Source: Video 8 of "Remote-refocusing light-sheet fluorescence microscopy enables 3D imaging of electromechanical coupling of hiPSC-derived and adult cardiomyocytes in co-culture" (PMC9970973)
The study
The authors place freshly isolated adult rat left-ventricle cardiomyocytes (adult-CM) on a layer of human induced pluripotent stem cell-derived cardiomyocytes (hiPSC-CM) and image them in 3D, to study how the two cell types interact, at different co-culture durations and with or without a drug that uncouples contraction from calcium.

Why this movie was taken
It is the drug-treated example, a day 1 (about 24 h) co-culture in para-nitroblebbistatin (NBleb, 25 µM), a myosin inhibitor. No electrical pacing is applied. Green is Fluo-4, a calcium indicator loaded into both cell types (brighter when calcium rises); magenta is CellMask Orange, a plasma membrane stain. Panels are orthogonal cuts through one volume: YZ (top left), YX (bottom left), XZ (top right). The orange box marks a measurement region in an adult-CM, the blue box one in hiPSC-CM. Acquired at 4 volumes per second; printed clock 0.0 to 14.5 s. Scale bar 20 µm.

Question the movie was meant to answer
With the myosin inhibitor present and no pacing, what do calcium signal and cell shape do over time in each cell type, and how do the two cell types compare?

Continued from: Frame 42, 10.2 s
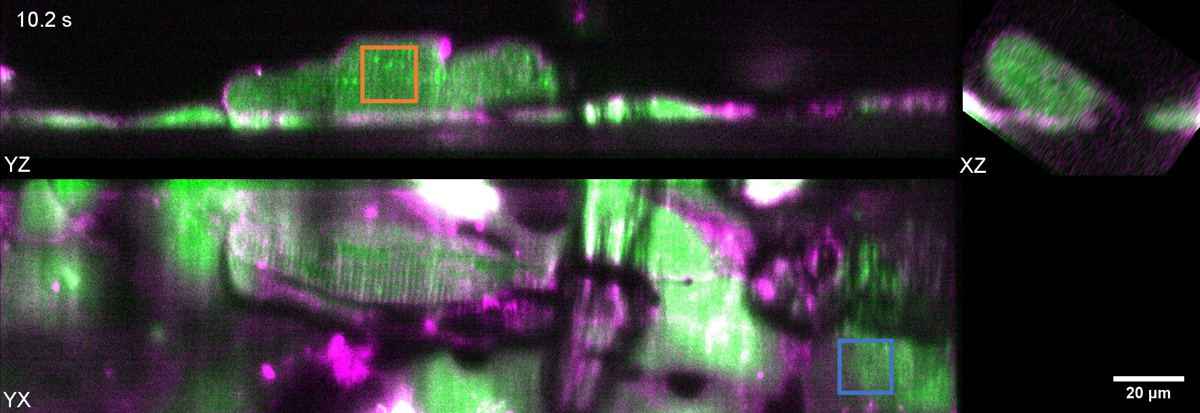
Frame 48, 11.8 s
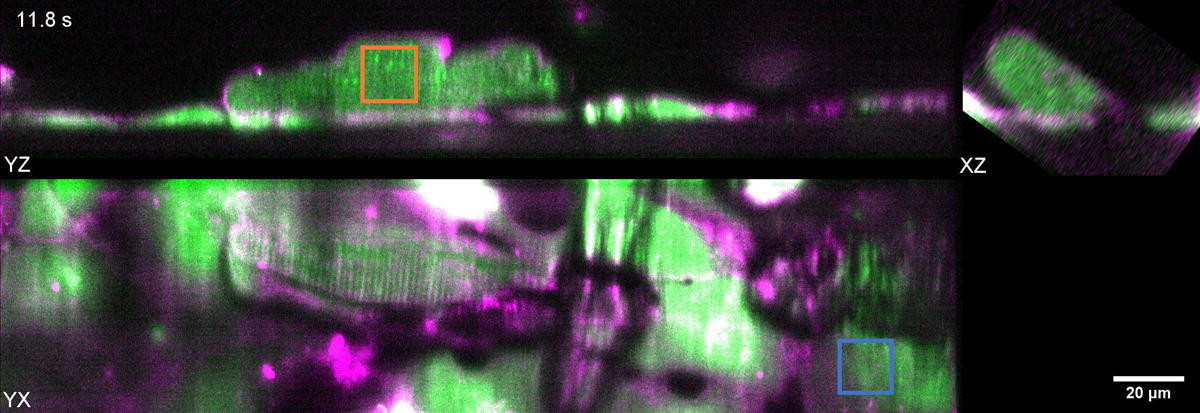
Both cell types remain at rest. Fluo-4 in the adult-CM changes only slightly, and no cell-wide wave or early release appears. The boxed hiPSC-CM are equally steady. Both have been silent for about 4.75 s since their second discharge, almost the whole interval that separated the first two, so the 12 s test of a regular rhythm is still open.

The adult cell's resting Fluo-4 has crept up to about 10% above its level before the first transient, whereas its CellMask signal changes much less. Resting calcium may have risen modestly, which has been reported with blebbistatin in other human stem cell-derived cardiomyocytes (PMC13481002), but slow changes in dye are as plausible. Slow brightening of some hiPSC-CM beyond the blunt end occurs in both stains, which favours focal drift there.

The adult cell's ends and striations do not move, but without a calcium rise this does not test NBleb.

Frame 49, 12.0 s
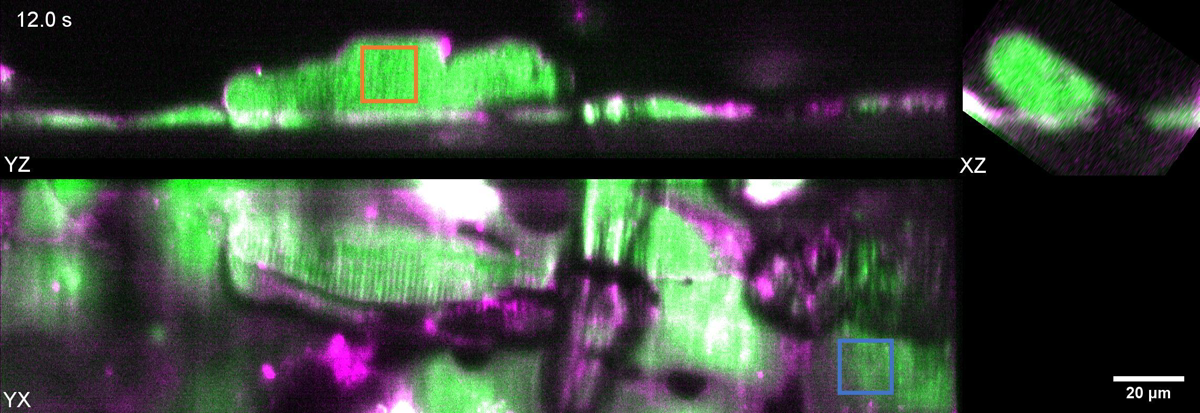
The adult-CM and the hiPSC-CM have fired together a third time, as the earlier 5 s interval predicted. Fluo-4 in the adult cell again rises by more than half along its whole length and depth within one volume, and the boxed hiPSC-CM gain about 12%. Shared transients at about 2, 7 and 12 s point to one slow excitation near 0.2 Hz that reaches both cell types, rather than random activity in either. hiPSC-CM often fire spontaneously, whereas adult ventricular cells usually wait for a trigger, so a pacemaker in the sheet is the likelier source. Both begin within the same volume, however, so the leader is not seen, and a coupled cell outside the field remains possible. Spontaneous store release seems less likely, since no wave has been seen.

The residual twitch returns: the sheet beyond the tapered end shifts about 0.3 µm toward the adult cell, and that end moves in by about 0.2 µm. The adult striations keep their spacing, so NBleb is suppressing nearly all the shortening.

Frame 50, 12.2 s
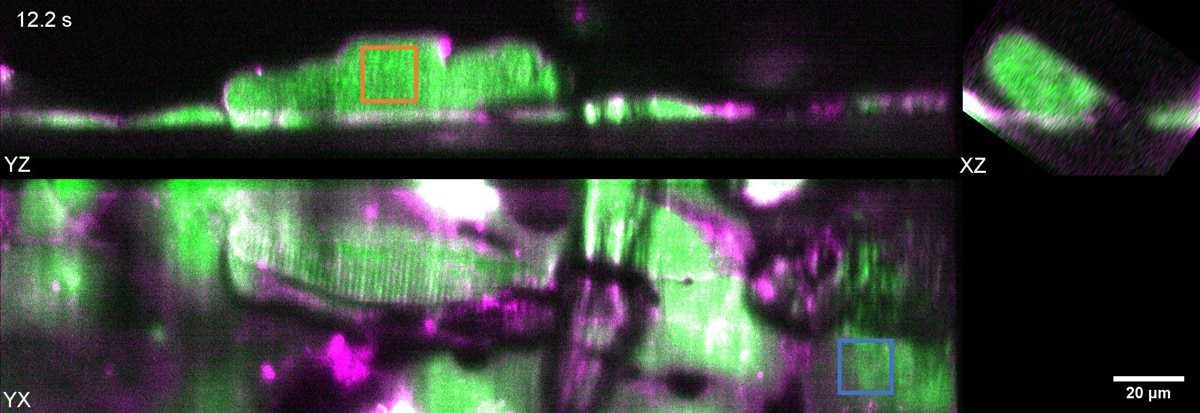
The adult-CM has begun clearing its third release within one volume, while the boxed hiPSC-CM are still rising to their peak. Adult Fluo-4 falls by about a third of its rise along the whole cell, but the cytosol is well above rest and the persistent spots are only starting to re-emerge. SERCA, with a smaller contribution from sodium-calcium exchange, probably drives this fall. Its recurrence suggests that firing at about 0.2 Hz leaves ample time for the store to refill.

The boxed hiPSC-CM have now peaked one volume after the adult cell's brightest volume in all three events. The delay fits slower, less synchronous release in immature cells; it need not mean that they were excited later. Signal in the layer directly beneath the adult cell dims with it, again as spillover would.

The sheet has returned to its earlier position, and the adult striations stay in register while calcium is still raised in both cell types, as expected if NBleb disables most myosin without stopping calcium cycling.

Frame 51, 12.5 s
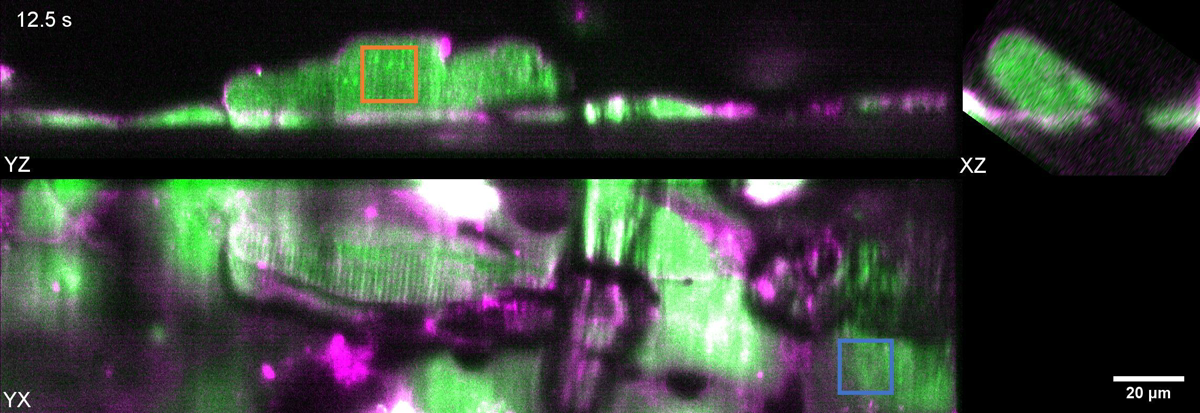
The adult-CM is midway through its third recovery, with cytosolic calcium still falling at much the same pace as in the preceding volume. Fluo-4 dims along the whole cell and through its depth to about 40% of its rise, matching the first two transients, and the persistent spots and membrane striations stand out more clearly. The layer directly beneath fades too, as spillover would.

The boxed hiPSC-CM have passed their peak but keep about four fifths of their rise, so slower recovery accompanies all three shared discharges. Every adult transient in view has been matched by one in the sheet and the reverse, which is what electrical coupling about a day after plating would produce. Synchrony alone cannot show gap junctions, or tell which cell type drives the other.

The adult striations keep their spacing and the sheet has been still since its brief twitch, so a third calcium cycle is passing with very little mechanical effect, as expected with NBleb.

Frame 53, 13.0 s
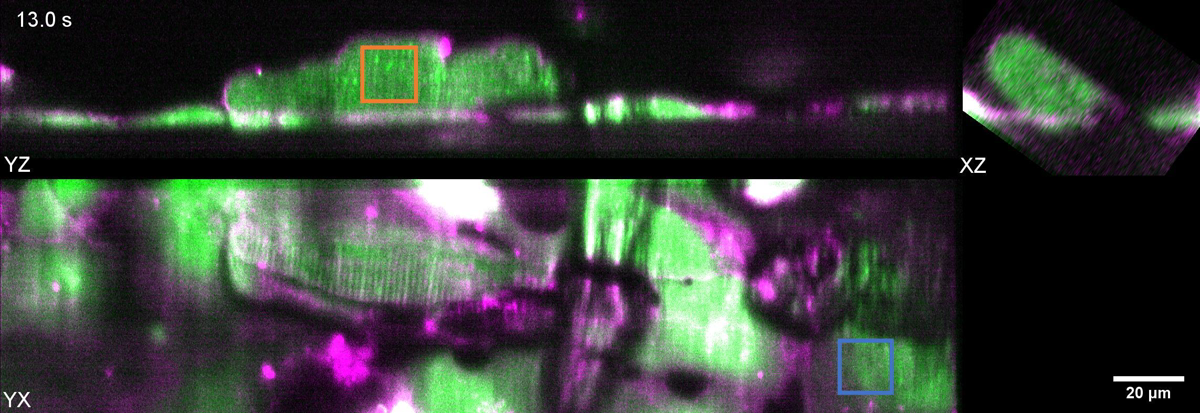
The adult-CM is ending its third transient, with about a seventh of its rise left 1 s after release. Fluo-4 dims along the whole cell in shrinking steps, as in the first two recoveries. The absolute level is a little higher than at the same stage of those, continuing the slow upward creep of the baseline. Each release is still mostly cleared, so reuptake and extrusion keep working with NBleb present, although a small rise in resting calcium cannot be told from a change in dye.

The boxed hiPSC-CM retain nearly half of their rise. The adult cell recovers first every time, even though both start within the same volume.

The adult cell's ends and CellMask striations are back in register, and the sheet lies still. A third full cycle has therefore passed with only the brief submicrometre twitch during release, as expected if nearly all myosin is disabled. A fourth shared discharge would be due near 17 s, after the recording ends.

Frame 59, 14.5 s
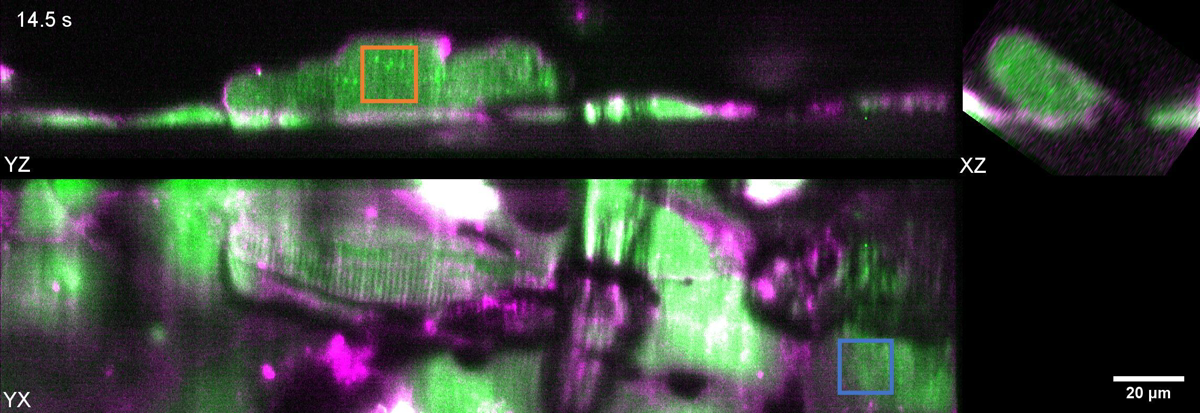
Both cell types finish the recording at or near rest. Fluo-4 in the adult-CM loses the remainder of its third transient and then varies little between volumes, and the boxed hiPSC-CM complete their slower recovery. No cell-wide wave or early discharge appears. Shared firing at about 0.2 Hz fits one excitation reaching both cell types, with its source unresolved: a pacemaker in the sheet is likely, but a cell out of view or the adult cell itself could lead.

Over the whole record, both cell types cycled calcium three times. The adult cell's striations kept their spacing, and its tapered end and the neighbouring sheet moved only about 0.2 to 0.3 µm, briefly, at each release, with somewhat larger shifts in parts of the sheet. That is nearly complete uncoupling, as expected of NBleb acting downstream of calcium, with a small residual twitch. Movement shorter than a volume may be underestimated. Slow brightening of some hiPSC-CM does not follow the beats and is probably focal drift.

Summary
An adult-CM rests on a hiPSC-CM sheet. Excitation normally opens L-type channels, and the entering calcium triggers ryanodine receptors to release more; calcium then lets myosin pull on actin, the step NBleb blocks. Both cell types raised calcium together at 2.0, 7.0 and 12.0 s. The adult-CM rose by about 60% along its whole length within one 0.25 s volume, which favours an action potential over a wave from one site. Its Fluo-4 fell to half in about 0.4 s and was near rest after about 1 s, presumably through SERCA and sodium-calcium exchange. The boxed hiPSC-CM rose by roughly 15%, peaked one volume later (2.2, 7.2, 12.2 s) and took about twice as long to recover. The adult striations kept their 1.76 µm spacing. At each release, the adult cell's tapered end moved in by about 0.2 µm and the sheet beyond it by about 0.3 µm, more in places, returning by about the next volume. Slow brightening of some hiPSC-CM and a 10% creep in the adult baseline do not follow the beats; focus, dye or a modest rise in resting calcium could explain them.

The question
The movie largely answers this. Without pacing, adult-CM and hiPSC-CM fired in synchrony about every 5 s, in three of three events. The adult transient was larger and faster; the hiPSC-CM transient was smaller and slower. Cell shape barely changed: calcium cycled with only a brief submicrometre twitch. In the study's untreated day 1 co-culture (Supplementary Video 6), parts of the cells moved by up to about 0.8 µm in the plane of the sheet, for more than a second per beat. The contrast supports uncoupling by NBleb, although these are different fields and sampling every 0.25 s may underestimate brief movement.

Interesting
First, the shared 5 s rhythm shows that excitation reaches both cell types at day 1. Gap junctions are the likely route and a hiPSC-CM pacemaker the likely source, but both types start within one volume. Blebbistatin lowered inward-rectifier current in other human stem cell-derived cardiomyocytes (PMC13481002), so the drug might also favour firing. I am confident of the synchrony, not of the leader. Faster imaging, voltage dye, a gap-junction blocker and adult-CM cultured alone would separate these.

Second, the slower hiPSC-CM transient fits immature cells whose poorly developed T-tubules leave calcium to spread inward (PMC10060306). I am confident of the difference in timing; relative size is less certain, because dye loading differs and bright areas saturate. Calibrated calcium dye and T-tubule staining would test it.

Third, the twitch at each release probably reflects myosin that NBleb did not block, in the sheet or in cells out of view. I am confident that tissue moved, but not which cell pulled. A dose series with faster volumes would show whether it disappears.

